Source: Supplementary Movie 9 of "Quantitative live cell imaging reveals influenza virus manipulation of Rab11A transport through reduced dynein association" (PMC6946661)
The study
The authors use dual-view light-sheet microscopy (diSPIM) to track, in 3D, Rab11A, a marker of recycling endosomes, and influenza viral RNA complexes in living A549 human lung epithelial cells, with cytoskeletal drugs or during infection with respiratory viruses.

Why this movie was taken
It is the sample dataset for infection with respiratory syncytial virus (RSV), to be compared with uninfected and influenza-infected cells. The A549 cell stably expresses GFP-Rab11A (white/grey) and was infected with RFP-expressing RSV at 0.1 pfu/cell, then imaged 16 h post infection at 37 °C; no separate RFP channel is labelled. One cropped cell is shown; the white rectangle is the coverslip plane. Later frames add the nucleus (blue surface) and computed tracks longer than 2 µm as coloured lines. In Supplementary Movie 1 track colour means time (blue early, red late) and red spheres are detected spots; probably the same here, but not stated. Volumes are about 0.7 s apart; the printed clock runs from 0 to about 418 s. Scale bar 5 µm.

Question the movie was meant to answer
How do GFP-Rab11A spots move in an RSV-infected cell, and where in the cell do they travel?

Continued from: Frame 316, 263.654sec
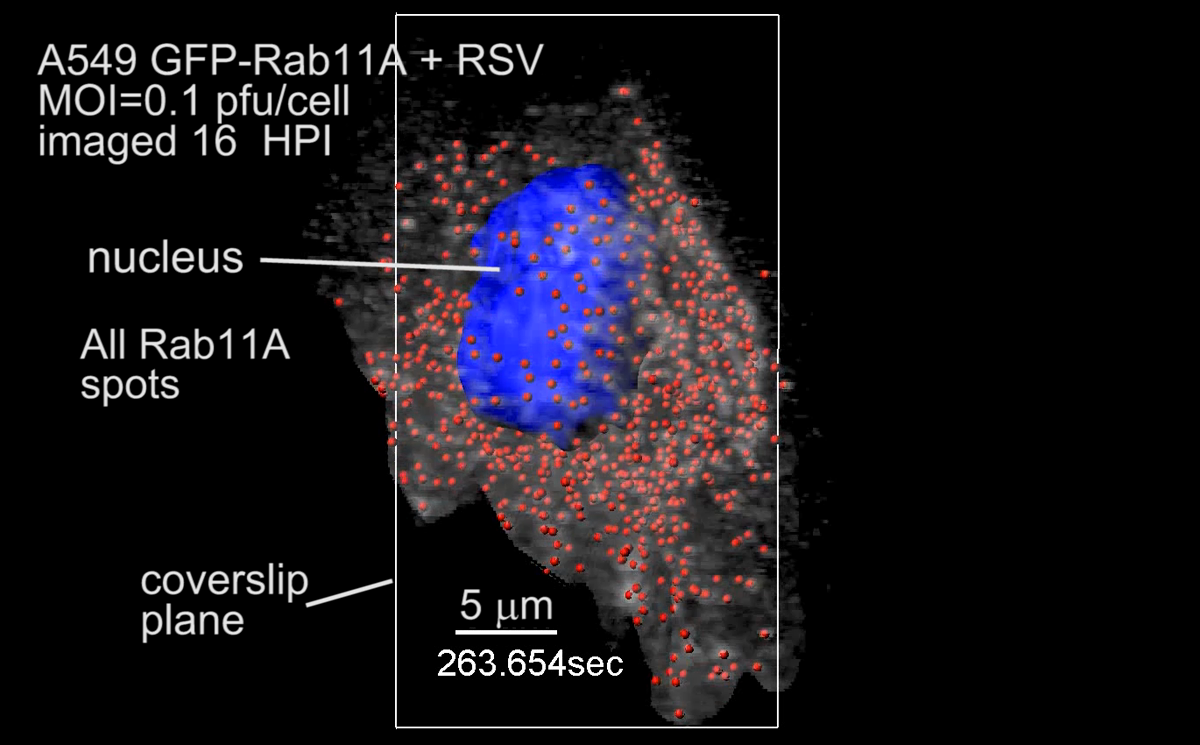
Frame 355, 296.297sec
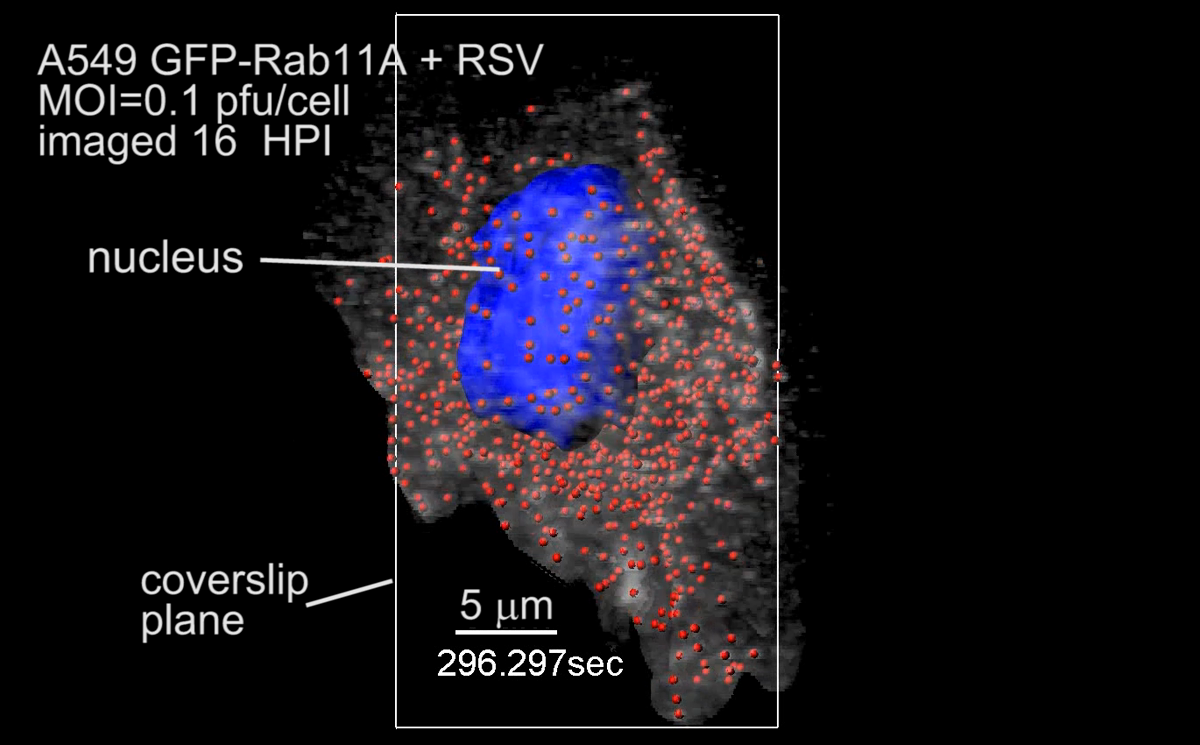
The recycling system stays at steady state for another 33 s: about 450 Rab11A carriers reshuffle, but the belt at the store end of the nucleus and along the long edge stays densest. Short rows form and dissolve over the nucleus within seconds. They could be carriers briefly sharing a microtubule or chance alignments among so many spots, so they are weak evidence for tracks.

Some membranes stay put. At the end of the lowest protrusion a spot recurs at nearly the same place throughout, as one does at the upper tip, suggesting carriers held at, or repeatedly reaching, these cell ends. The bright patch at the lower margin also persists, about 2 µm across yet bearing only one or a few detected spots, several times fewer per area than the crowded belt. It is probably a large endosome or a tight vesicle group, so spot counts understate the Rab11A membrane there.

Whether these sites receive moving carriers, or whether RSV alters that traffic, remains unresolved.

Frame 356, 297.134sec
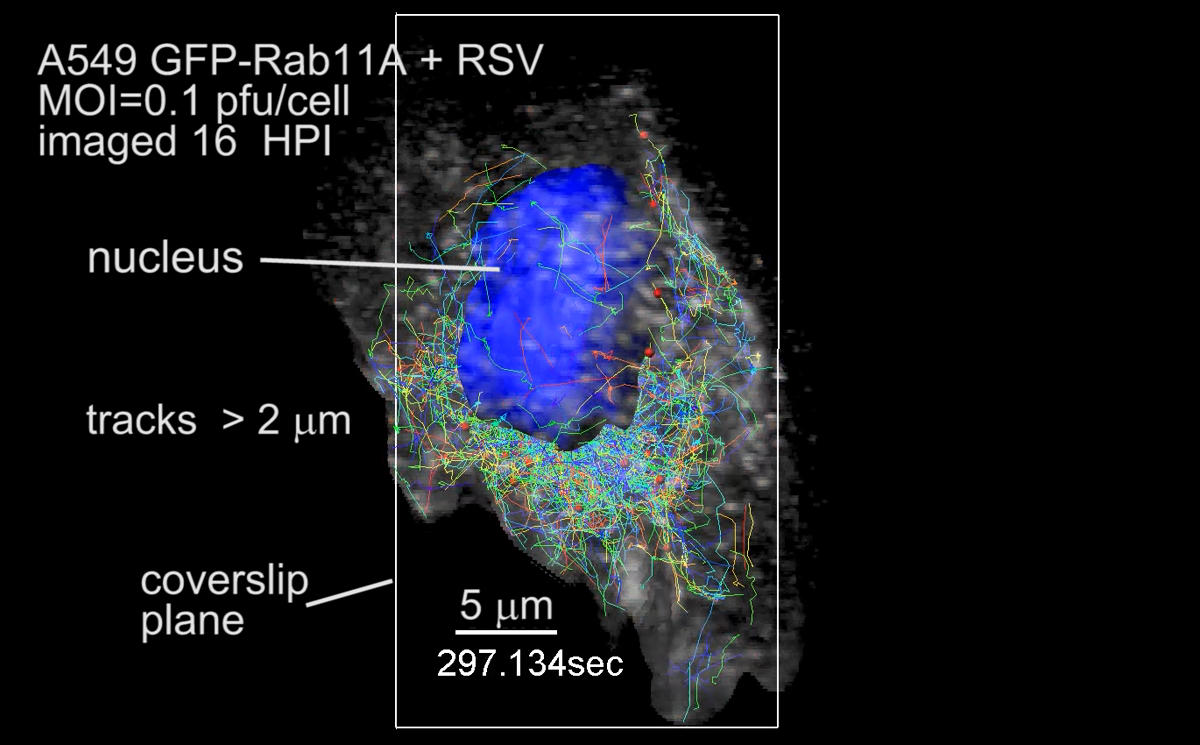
The Rab11A carriers that travel farthest are concentrated around the lower half of the nucleus. Tracks longer than 2 µm form a dense mesh in the cytoplasm beside its lower end and up both flanks, around the hidden central store. The mesh stops abruptly at the nuclear outline, as expected if it continues unseen between nucleus and coverslip, where the store probably lies. The tracks did not arise in 0.8 s; they summarise movement over a longer period, and if their colours encode time, early and late runs share this region. Many paths bend, kink and cross, suggesting repeated runs, pauses and switches on a microtubule network around the store, though linking errors among crowded spots could add kinks.

Along the upper long edge, a narrow bundle of tracks parallels the margin, supporting my earlier aligned routes there. Lower along that edge, spots were abundant but long tracks are sparse, so most of those carriers are probably confined or followed too briefly. A few paths cross over the nucleus or reach the upper tip and lowest protrusion, so carriers do visit these ends. Net direction and any RSV effect remain unresolved.

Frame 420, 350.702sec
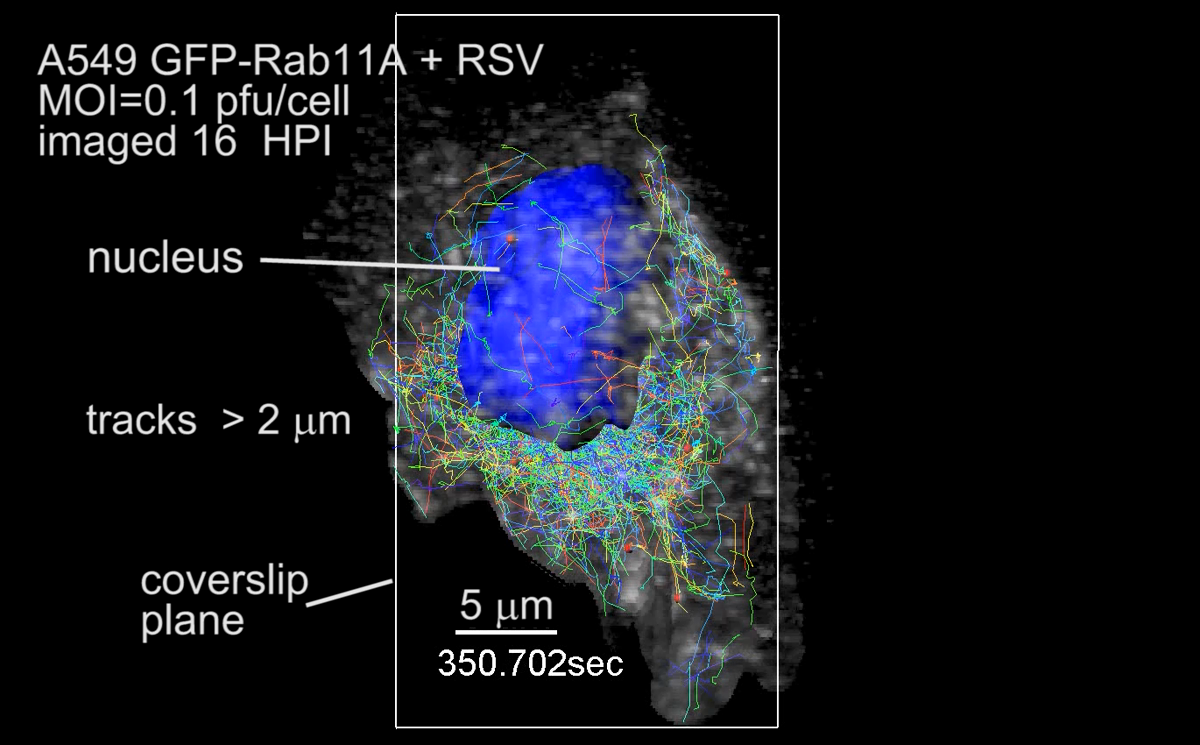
Long-distance travel turns out to be a minority activity: only about 5 to 15 carriers on long tracks show at a time, against about 450 detected earlier, although the mesh and nucleus hide some and broken tracks would drop others. The mesh is identical throughout these 53 s, so it is a fixed summary of the recording; the spheres, carriers belonging to those tracks, are what move. In other work about 10% of RSV RNA complexes, a third of them with Rab11a, show such long displacements (PMC9262236).

Individual runs can now be followed, and they go both ways. Near the lower margin one carrier travels about 3.4 µm toward the nucleus between 307 and 312 s, while a neighbour moves outward along the same group of converging paths. Along the lower long edge a carrier runs about 3 µm toward the lower cell end at 321-325 s, and another moves about 3.8 µm the opposite way by 347 s. At about 0.4-0.7 µm/s on average, these fit dynein and kinesin sharing microtubules around the store, though neither is labelled.

The end of one narrow bundle is occupied at 306 s and again at 351 s, favouring a reused route over random wandering. Another carrier lies beside the persistent lower patch at 351 s, without proof of docking. Any RSV effect remains unresolved.

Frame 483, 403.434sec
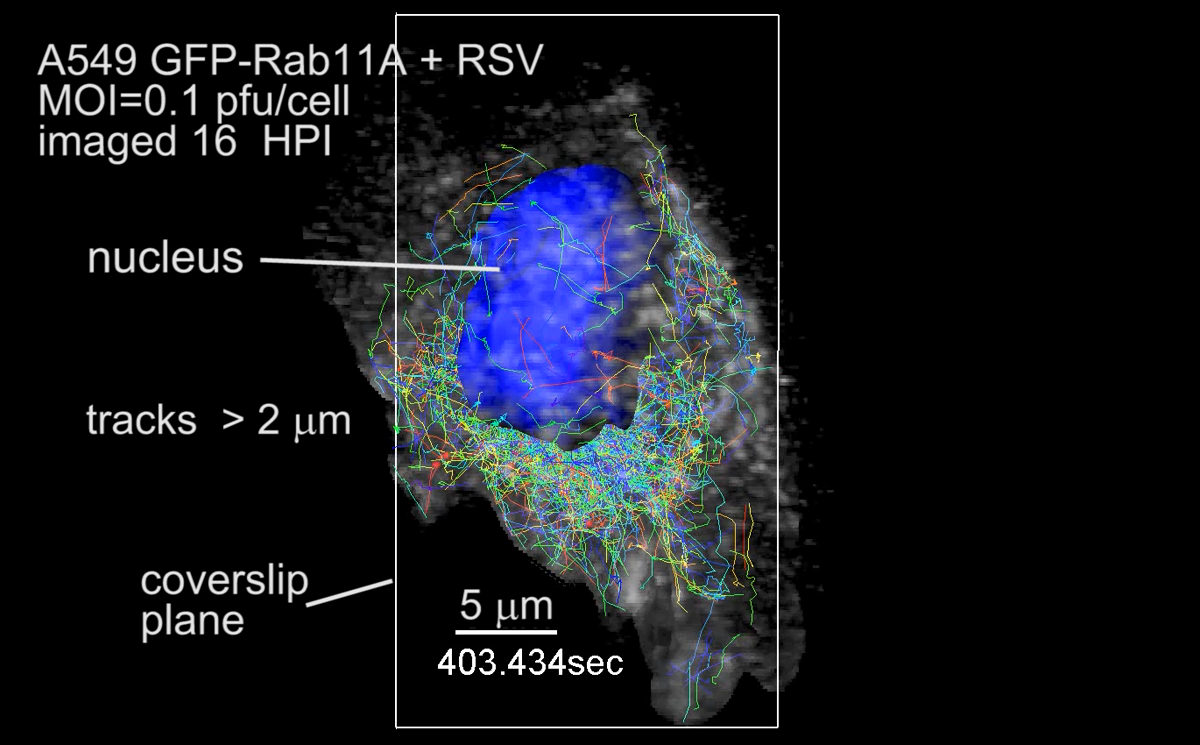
Rab11A carriers in the thin cytoplasm over the nucleus alternate directed runs with long stops. From 358 to 364 s one carrier moves about 2.7 µm toward the long edge, near 0.5 µm/s. Close to where it ends, a carrier then shifts by no more than about 1 µm from 381 to 402 s. Between 389 and 392 s another travels about 2 µm toward the upper nucleus and then waits until 395 s, while a third creeps about 2.5 µm in that direction between 387 and 398 s. If each is one carrier, the same cytoplasm supports fast runs, slow movement and holding, probably as motors engage, oppose each other or let go; tethering to actin is another possible brake. By 403 s no carrier on a long track shows there.

Carriers over and above the nucleus largely occupy late-coloured paths, supporting the time coding. Early and late paths mix beside the lower nucleus, so traffic near the store probably continued throughout. Only about six carriers show at 403 s, but numbers had dipped as low near 345 s and recovered to about 14, so transport need not have slowed; runs cut off by the end of recording would also fail the 2 µm cutoff. An RSV effect remains unresolved without the uninfected comparison.

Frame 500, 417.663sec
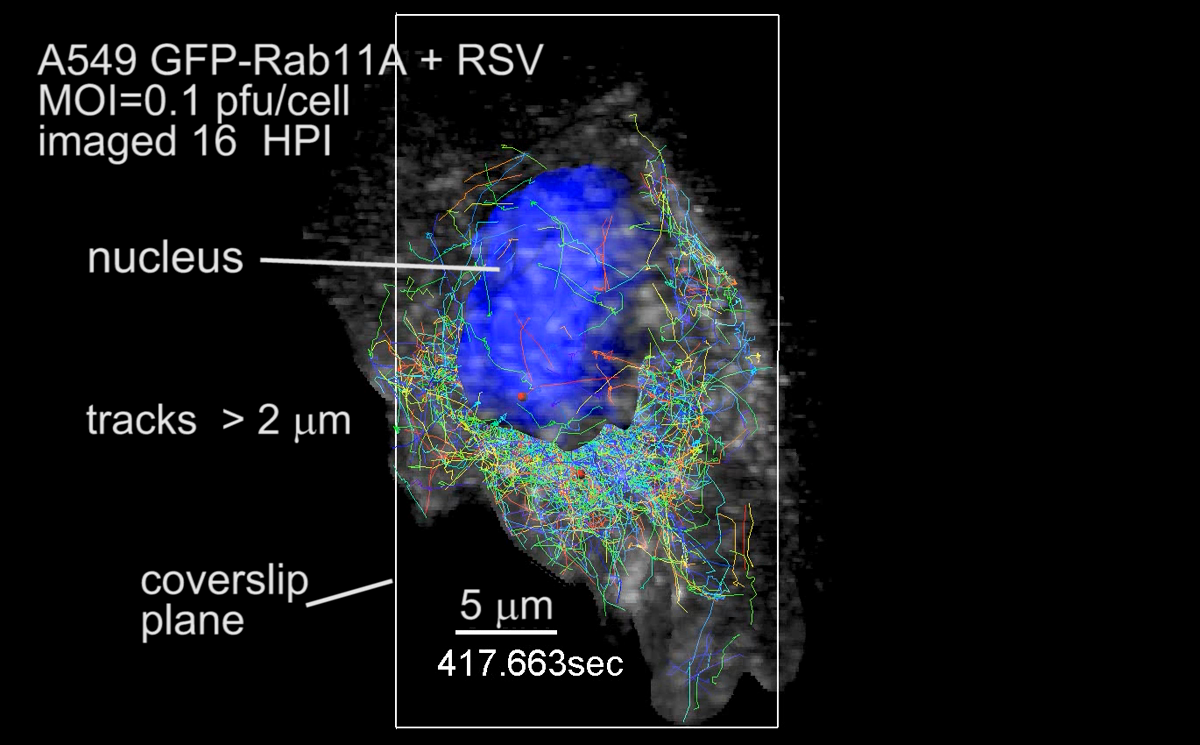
Individual Rab11A carriers continue to make directed runs separated by stops. Over the nucleus, one carrier follows a nearly straight path about 4.8 µm long toward the flank away from the long edge, starting at 411-412 s and reaching its end by 415-416 s; about 3 µm of this falls in one step, which could be a linking error, but the last 1.7 µm is seen in smaller steps. Its neighbour moves about 1.5 µm along another straight path toward the upper nucleus. Near the lower long edge, a carrier moves about 2.4 µm toward the lower cell end between 408 and 411 s, so long runs occur there too, though rarely.

If these are the same carriers, projected speeds of about 1 µm/s fit dynein or kinesin on microtubules, although myosin V is not excluded. The first carrier then holds its place to 418 s, too short a stop to interpret, since some volumes are shown twice. Across the tracked period about as many long-range carriers moved toward the place of the store as away from it, so traffic looks bidirectional, with no net flow.

Only two carriers show at 418 s, probably because the recording ends. Rab11A membranes thus still travel long distances, mostly around the lower nucleus; whether RSV alters their speed or frequency requires the uninfected comparison.

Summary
In other cells, Rab11A recycling endosomes gather near the microtubule-organising centre and motors carry membrane from there to the surface and back. This cell keeps that layout for as long as it can be seen. From 0 to 115 s a Rab11A store about 7 µm across stays in place, with almost constant area, while its lumps reshuffle and puncta fill the cytoplasm to the margins. The nuclear surface, added at 116 s, covers the store. Because the cell is seen from its free surface, the store probably lies between nucleus and coverslip.

About 450 carriers, detected from 211 to 296 s, change pattern but stay densest around the store end of the nucleus and along the long edge, so transport, tethering and fusion probably balance. The tracks shown from 297 s summarise runs over 2 µm, and only about 5 to 15 carriers on such tracks show at a time. Carriers mix stops, one of about 20 s, with directed runs of 2-4 µm, in both directions. The speeds, about 0.5 µm/s and reaching about 1 µm/s over a few seconds, suit motors on microtubules, though neither tracks nor motors are labelled.

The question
The movie answers this partly. Where carriers travel is fairly clear: the tracks at 297 s, unchanged to 418 s, show long runs beside the lower end of the nucleus and up both flanks, with a narrow bundle along the upper long edge and a few runs over the nucleus and into the lowest protrusion. How they move is partly clear: between 297 and 418 s several dozen carriers can be followed, about as many moving toward the store's position as away, in runs broken by stops. Their identity between volumes is inferred, depth movement is not seen, and the nucleus hides the routes closest to the store. Other work reports that RSV RNA complexes move with Rab11a vesicles and that transferrin recycling rises in RSV-infected A549 cells (PMC9262236), but one cell, with infection unconfirmed and no matched uninfected tracks, cannot show whether RSV changes this traffic.

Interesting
First, carriers are abundant along the middle and lower long edge at 211-296 s, yet few join long tracks there: relative to the spots detected, several times fewer than beside the store. They may be held in cortical actin; in HeLa cells myosin Vb acts as a dynamic tether on peripheral endosomes (PMC2533098). Broken linking in crowded areas is possible. I am fairly sure of the mismatch, unsure of its cause. Displacement analysis with actin disruption or acute myosin Vb inhibition would test it.

Second, a Rab11A patch about 2 µm across builds up near the lower margin from about 25 s, is distinct by 140 s and persists to the end, but bears few detected spots. It could be a large endosome, a vesicle cluster, a thicker part of the cell or, more speculatively, a viral assembly site. Its growth and persistence are fairly sure. Transferrin pulse-chase, RSV protein staining and photobleaching would help separate these.

Third, the store probably sits on the coverslip side of the nucleus, whereas Rab11A in the study's uninfected cells is mostly apical. I am fairly sure of the viewing side, unsure that RSV is the cause, since cells vary. Measuring store height against the nucleus in many infected and uninfected cells, with a centrosome marker, would test it.

